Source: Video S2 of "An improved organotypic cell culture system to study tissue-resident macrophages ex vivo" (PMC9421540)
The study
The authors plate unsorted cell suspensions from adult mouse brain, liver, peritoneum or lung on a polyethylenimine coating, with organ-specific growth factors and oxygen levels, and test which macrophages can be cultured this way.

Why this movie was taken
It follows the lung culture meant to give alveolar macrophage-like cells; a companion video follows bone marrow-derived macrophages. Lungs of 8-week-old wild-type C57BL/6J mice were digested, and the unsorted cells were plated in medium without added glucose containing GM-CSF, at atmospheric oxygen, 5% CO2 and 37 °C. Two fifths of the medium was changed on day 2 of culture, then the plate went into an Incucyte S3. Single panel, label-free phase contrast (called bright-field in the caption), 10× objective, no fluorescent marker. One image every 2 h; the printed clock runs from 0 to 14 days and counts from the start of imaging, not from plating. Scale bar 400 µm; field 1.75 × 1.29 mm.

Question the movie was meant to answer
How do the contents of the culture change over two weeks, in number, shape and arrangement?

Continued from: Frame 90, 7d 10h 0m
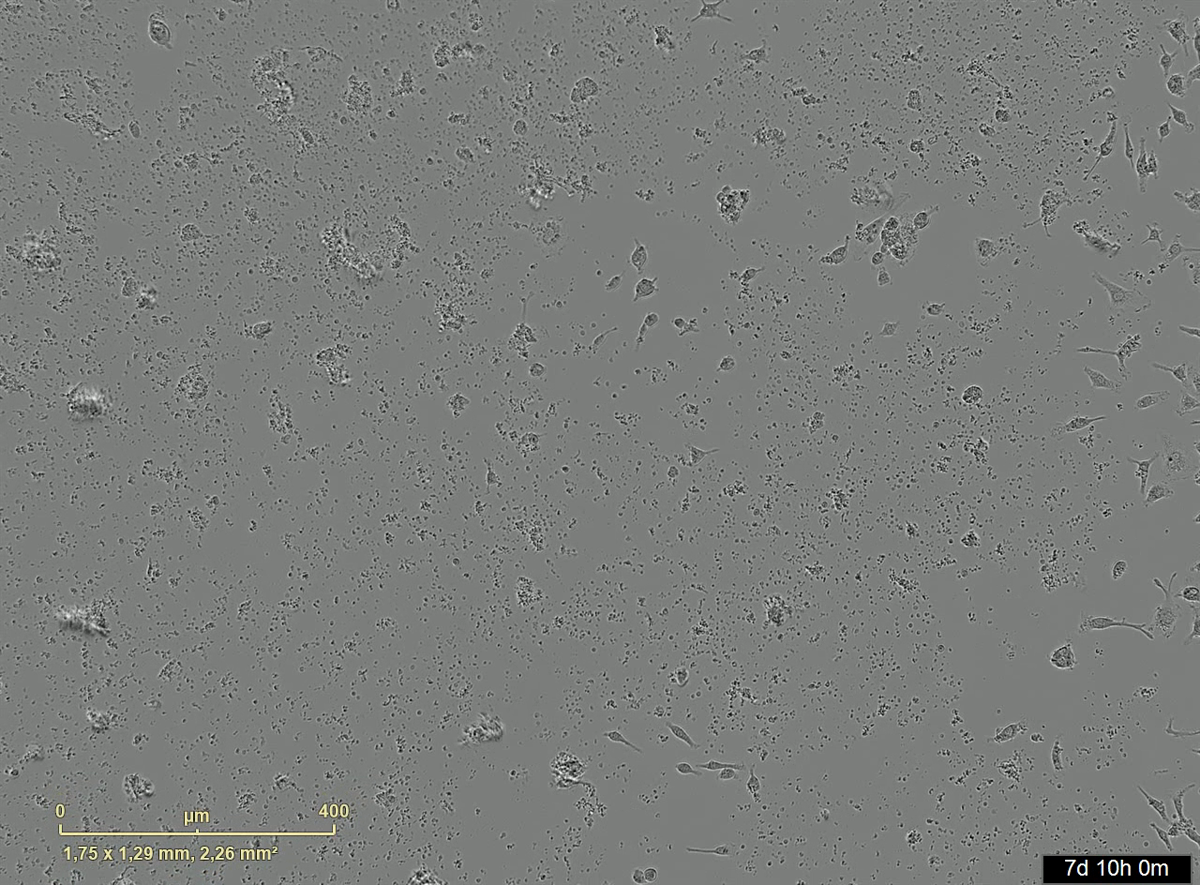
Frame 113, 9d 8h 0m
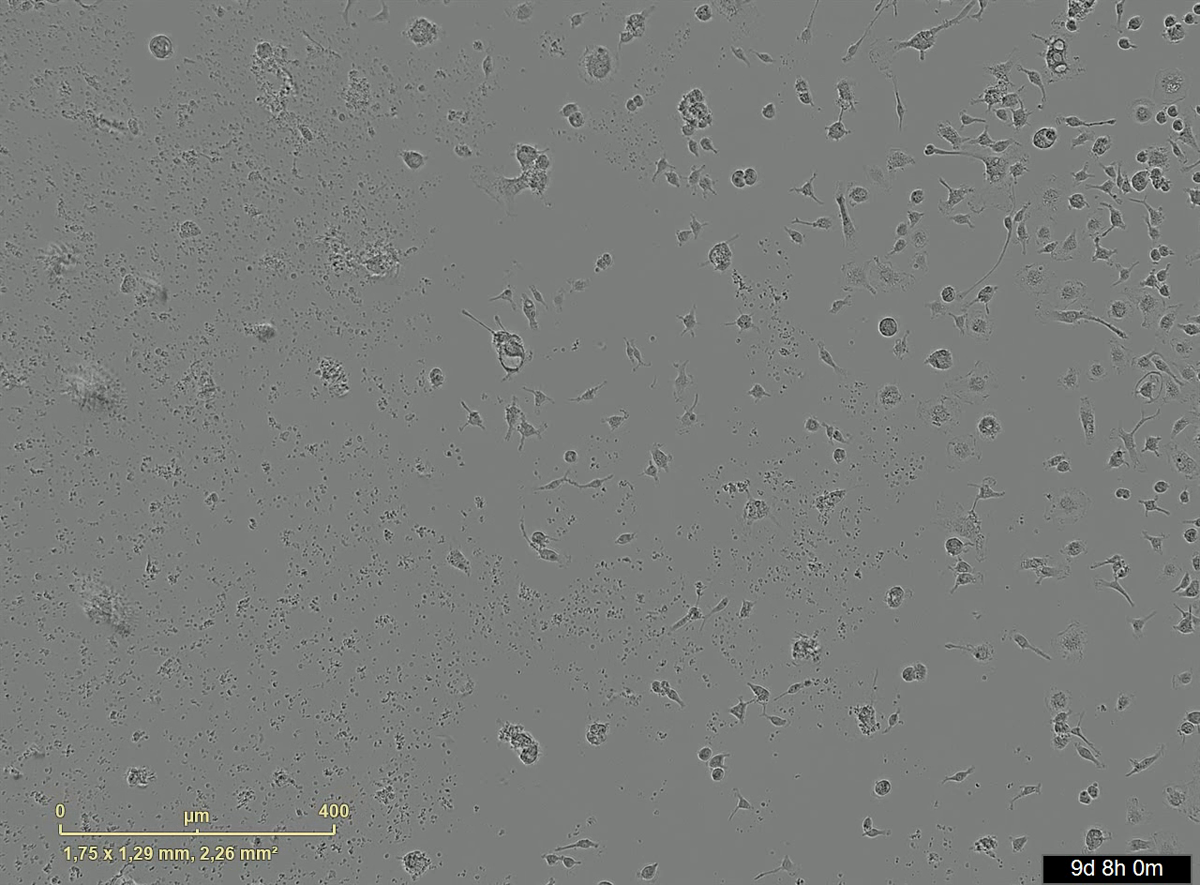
The culture has shifted from scattered survivors to a spreading, proliferating population that clears the surface as it advances. Recognisable adherent cells rise several-fold to roughly two hundred, densest near the outer edge where they first accumulated. Local division contributes: in the outer half a rounded granular cell gives way to two adjoining cells between 8d 12h and 8d 14h, and touching round pairs are common elsewhere. Incoming cells probably add to it.

Small bodies are already sparse around the outer cells by 8d 2h. By 9d 8h more than half the field is largely bare, while the opposite third, with few spread cells, keeps most of its deposit and islands persist in mid-culture. This greatly strengthens the case for cell-driven clearance over washing, with phagocytosis the best explanation. Many compact or flat discs are granular, as expected of cells full of digested material, which might also feed them without added glucose.

Spindle, star-shaped and flat disc forms mix together. GM-CSF-driven alveolar macrophage-like cells now fit best, as GM-CSF is used to keep alveolar macrophages growing in other cultures (PMC8034741). The longest cells could still be stromal, but the companion culture of bone marrow-derived macrophages holds equally long ones, so length does not require it.

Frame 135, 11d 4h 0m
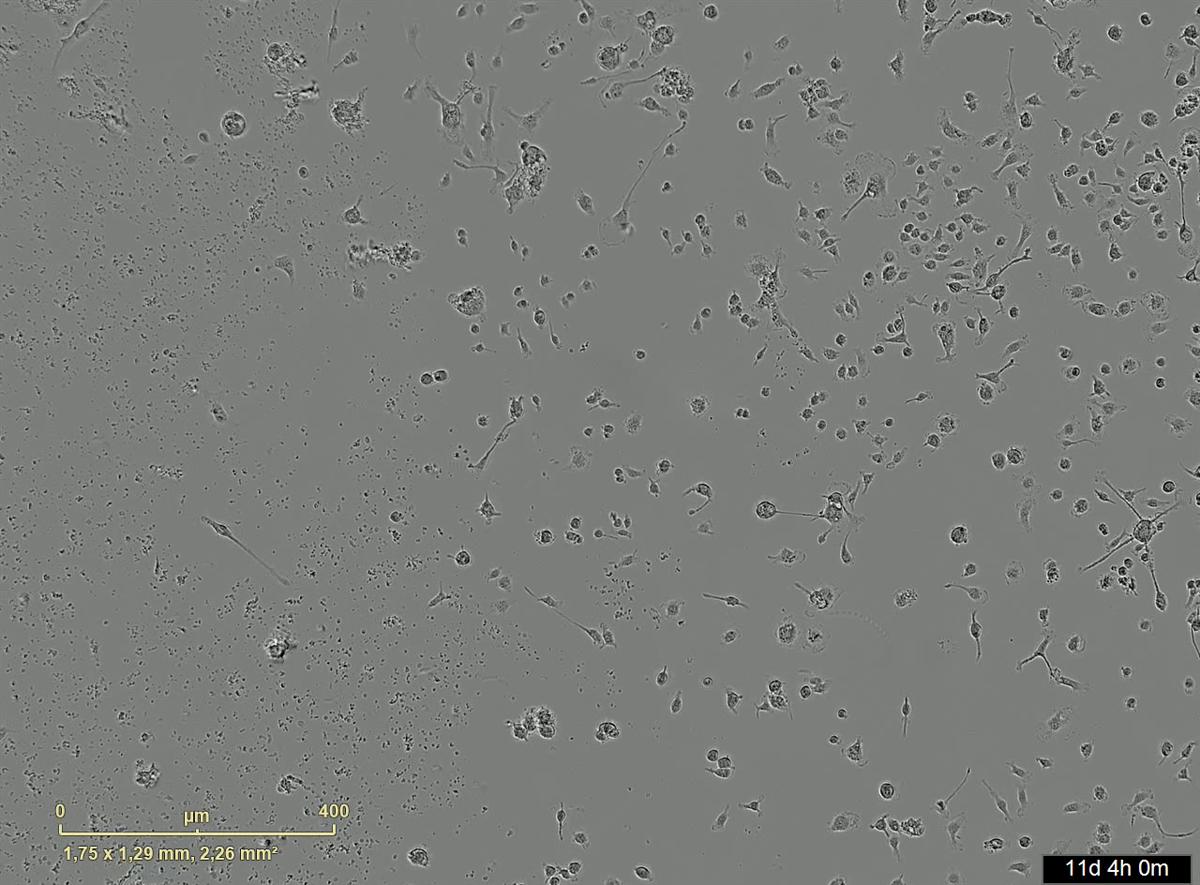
The adherent population keeps its ground and pushes its cleared zone inward, as expected if GM-CSF-supported macrophages are dividing and feeding on the residue. Recognisable cells rise to perhaps three hundred. In the outer half, many broad, thin discs give way to smaller, compact cells, often in touching pairs or tight groups. Division into smaller daughters may contribute, but retraction or incoming cells would look alike, and some touching pairs now stay together for about 12 h instead of crawling apart as earlier daughters did.

The mid-culture debris islands are already thinner by 9d 22h and are reduced to small remnants by 11d 4h. Clearance thus continues where cells are plentiful. The opposite third still holds a deposit, but it is losing bodies too as single cells enter it.

A spindle about 160 µm long lies in a sparsely covered patch of that deposit. It may be stromal, although macrophages in the companion bone marrow culture take the same shape. Near the outer edge, a thick body bears radiating processes of about 100 µm from 11d 2h; this could be one very large cell or several converging on a centre.

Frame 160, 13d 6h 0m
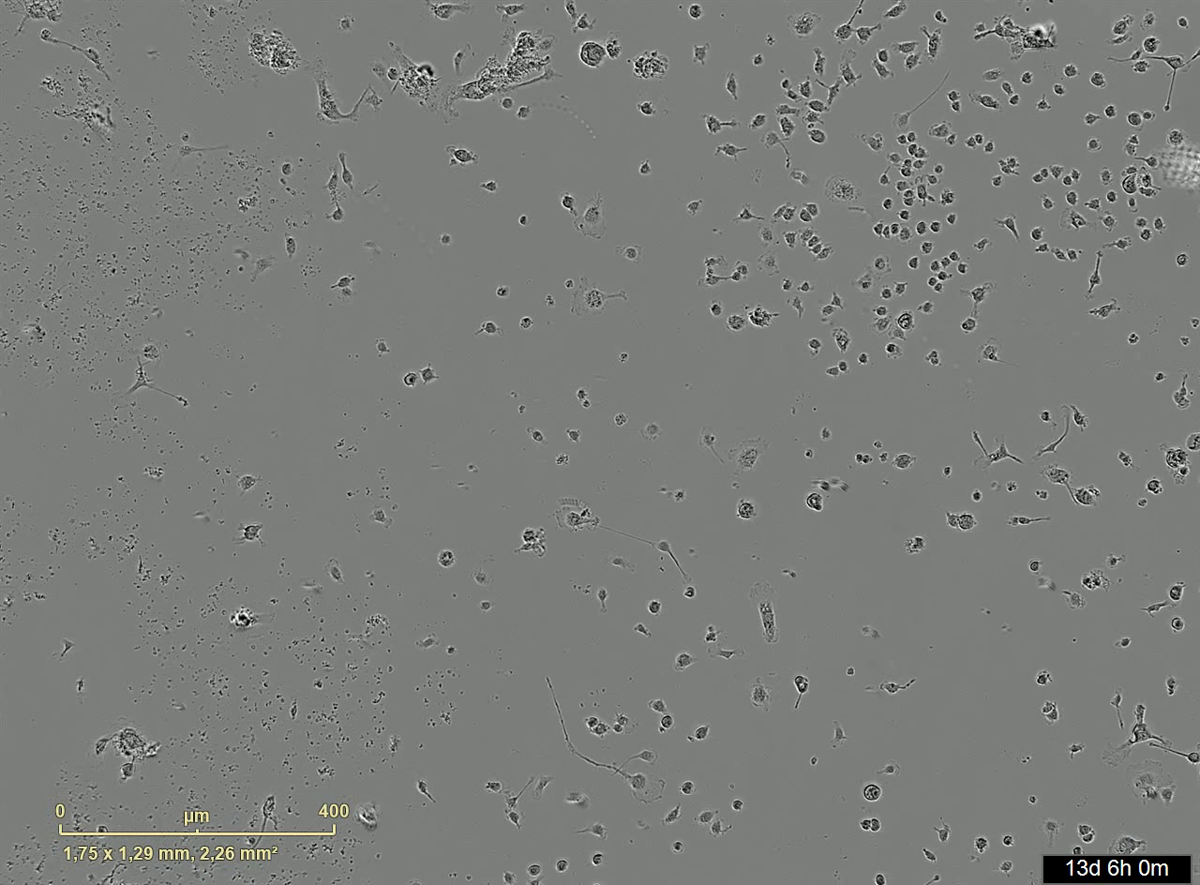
Expansion has ended and a slow loss has begun, while clearance continues. In the outer third, the upper region loses only a little, from about 120 to 105 cells since 11d 4h, but the lower region falls from about 80 to 60. Any division is being outweighed there by death, detachment or migration out of view. In the upper outer region many flattened or tapered cells, still common at 11d 12h, have become small compact bodies about 12–15 µm across, grouped closely. Without a rise in number, retraction explains this better than division. A rounded, alveolar macrophage-like state, or stress as residue, nutrients or GM-CSF run down, would fit equally well.

The deposit's edge retreats by roughly 100 µm or more, and what remains thins where cells have entered it. The remaining clumps carry spread cells along their margins, probably feeding or gripping.

The large radiating form is gone by 11d 6h, so it lasted only a few hours, but a similar one stands among the compact cells at 12d 0h. Long cells thus gather and part repeatedly. A few long-processed cells persist, some exceeding 150 µm; they may be stromal cells or elongated macrophages.

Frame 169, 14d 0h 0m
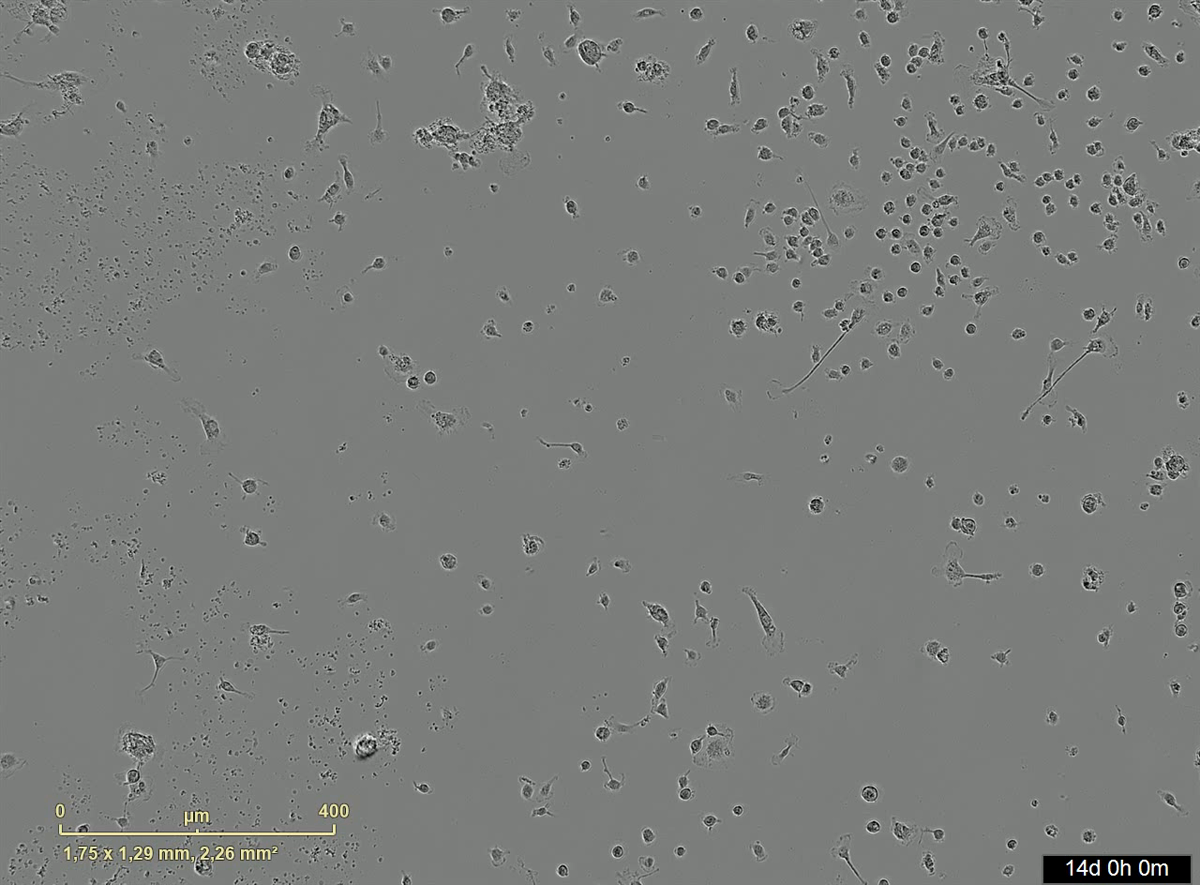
The culture ends in decline on one side and near-stability on the other, while a motile minority keeps working. In the lower outer region cells fall by about a third, from roughly 60 to 40, most of it by 13d 12h. The field had jumped by about 60 µm and back shortly before, so cells knocked loose by handling could explain the drop as well as death or emigration. The compact cells in the upper outer region largely keep their number, near one hundred, and their grouping, without obvious fragmentation. That makes acute death of this group unlikely and fits a rounded, alveolar macrophage-like state, although slow stress or depletion remains possible.

The long-processed cells turn over quickly. The star-shaped and curved cells near the outer edge are gone from their places by 13d 18h, and two cells about 160 µm long are evident only at 14d 0h, at sites without such forms six hours earlier. These are probably transient migratory shapes, so length alone is weak evidence for stromal identity.

The deposit thins further, with spread cells within it, and the upper clumps regroup into a compact mass, probably pulled by cells or shifted by fluid. Clearance remains incomplete; macrophage expansion followed by partial loss is the best explanation overall, but stromal cells cannot be excluded without a marker.

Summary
A digested lung leaves a few living cells among thousands of small, mostly inert bodies, from which a motile, probably macrophage-dominated population grows, peaks and then partly declines. For about five days, most of the bound deposit persisted while clumps settled, tore or drifted. Survivors were stretching and retracting by 0d 18h–1d 4h and migrating by 3d 6h. A rounded cell probably divided at 3d 18h, and between 5d 6h and 5d 16h four cells passed from spread to round or touching round pairs to paired daughters; one daughter divided again after about 28 h. From 6d 20h, cells accumulated faster near one edge, probably through immigration plus proliferation, passing thirty there by 7d 10h, roughly two hundred across the field by 9d 8h and perhaps three hundred by 11d 4h. Bare patches formed around motile cells by 5d 8h and merged, leaving over half the field largely bare by 9d 8h, which favours phagocytosis over washing. Added GM-CSF, which is used to culture alveolar macrophages elsewhere (PMC8034741), probably sustained growth, and digested residue may have helped feed it. After 11d 4h many cells became compact and the lower outer region lost about half its cells by 14d, while motile ones persisted.

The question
The movie answers the descriptive question clearly, but cell identity only partly. Number: almost no recognisable spread cells at 0d, a few at 1d–4d 8h, first divisions by 3d 18h–5d 16h, a several-fold rise from 7d 10h to about 11d 4h, then a partial decline; counts are estimates. Shape: scattered spindles gave way to a mixture of discs, stars and spindles, and finally to many compact round cells with some processes longer than 100 µm. Arrangement: cells became densest near one edge, with the cleared area advancing inward; deposit still remained opposite at 14d. GM-CSF-driven, alveolar macrophage-like cells are the best explanation. The companion bone marrow-derived macrophages show the same discs, stars and long spindles, and also rise and then decline, so neither the long shapes nor the late loss requires stromal cells; phase contrast cannot exclude them.

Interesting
First, clearance tracks cells: near the mid-culture group a third of the bodies had gone from their places by 5d 8h and about 60% by 6d 4h, while cell-free patches kept nearly all. Macrophages may be consuming lung residue and using it as fuel; mouse alveolar macrophages rely less on glycolysis than bone marrow-derived ones (PMC9309258). Clearance by cells is fairly certain; nutrition is a guess. Test with pH-sensitive labelled debris, cytochalasin D, and growth after debris removal.

Second, the population lags for days, then accumulates from one edge faster than the one cycle of about 28 h that could be timed would allow. Few founders may seed clones, or local crowding or residue may favour growth. A delayed rise is certain; its cause is not. Test by tracking a multicolour founder mixture with EdU labelling across the whole well.

Third, cells in the upper outer region become compact after 11d 12h and stay, while the lower outer region empties and other cells keep long, rapidly changing processes. This may be an alveolar macrophage-like state set by density, or depletion stress with detachment. The changes are clear; their meaning is uncertain. Test by adding fresh GM-CSF or debris, varying density, and staining for Siglec-F, CD11c, a fibroblast marker and viability.

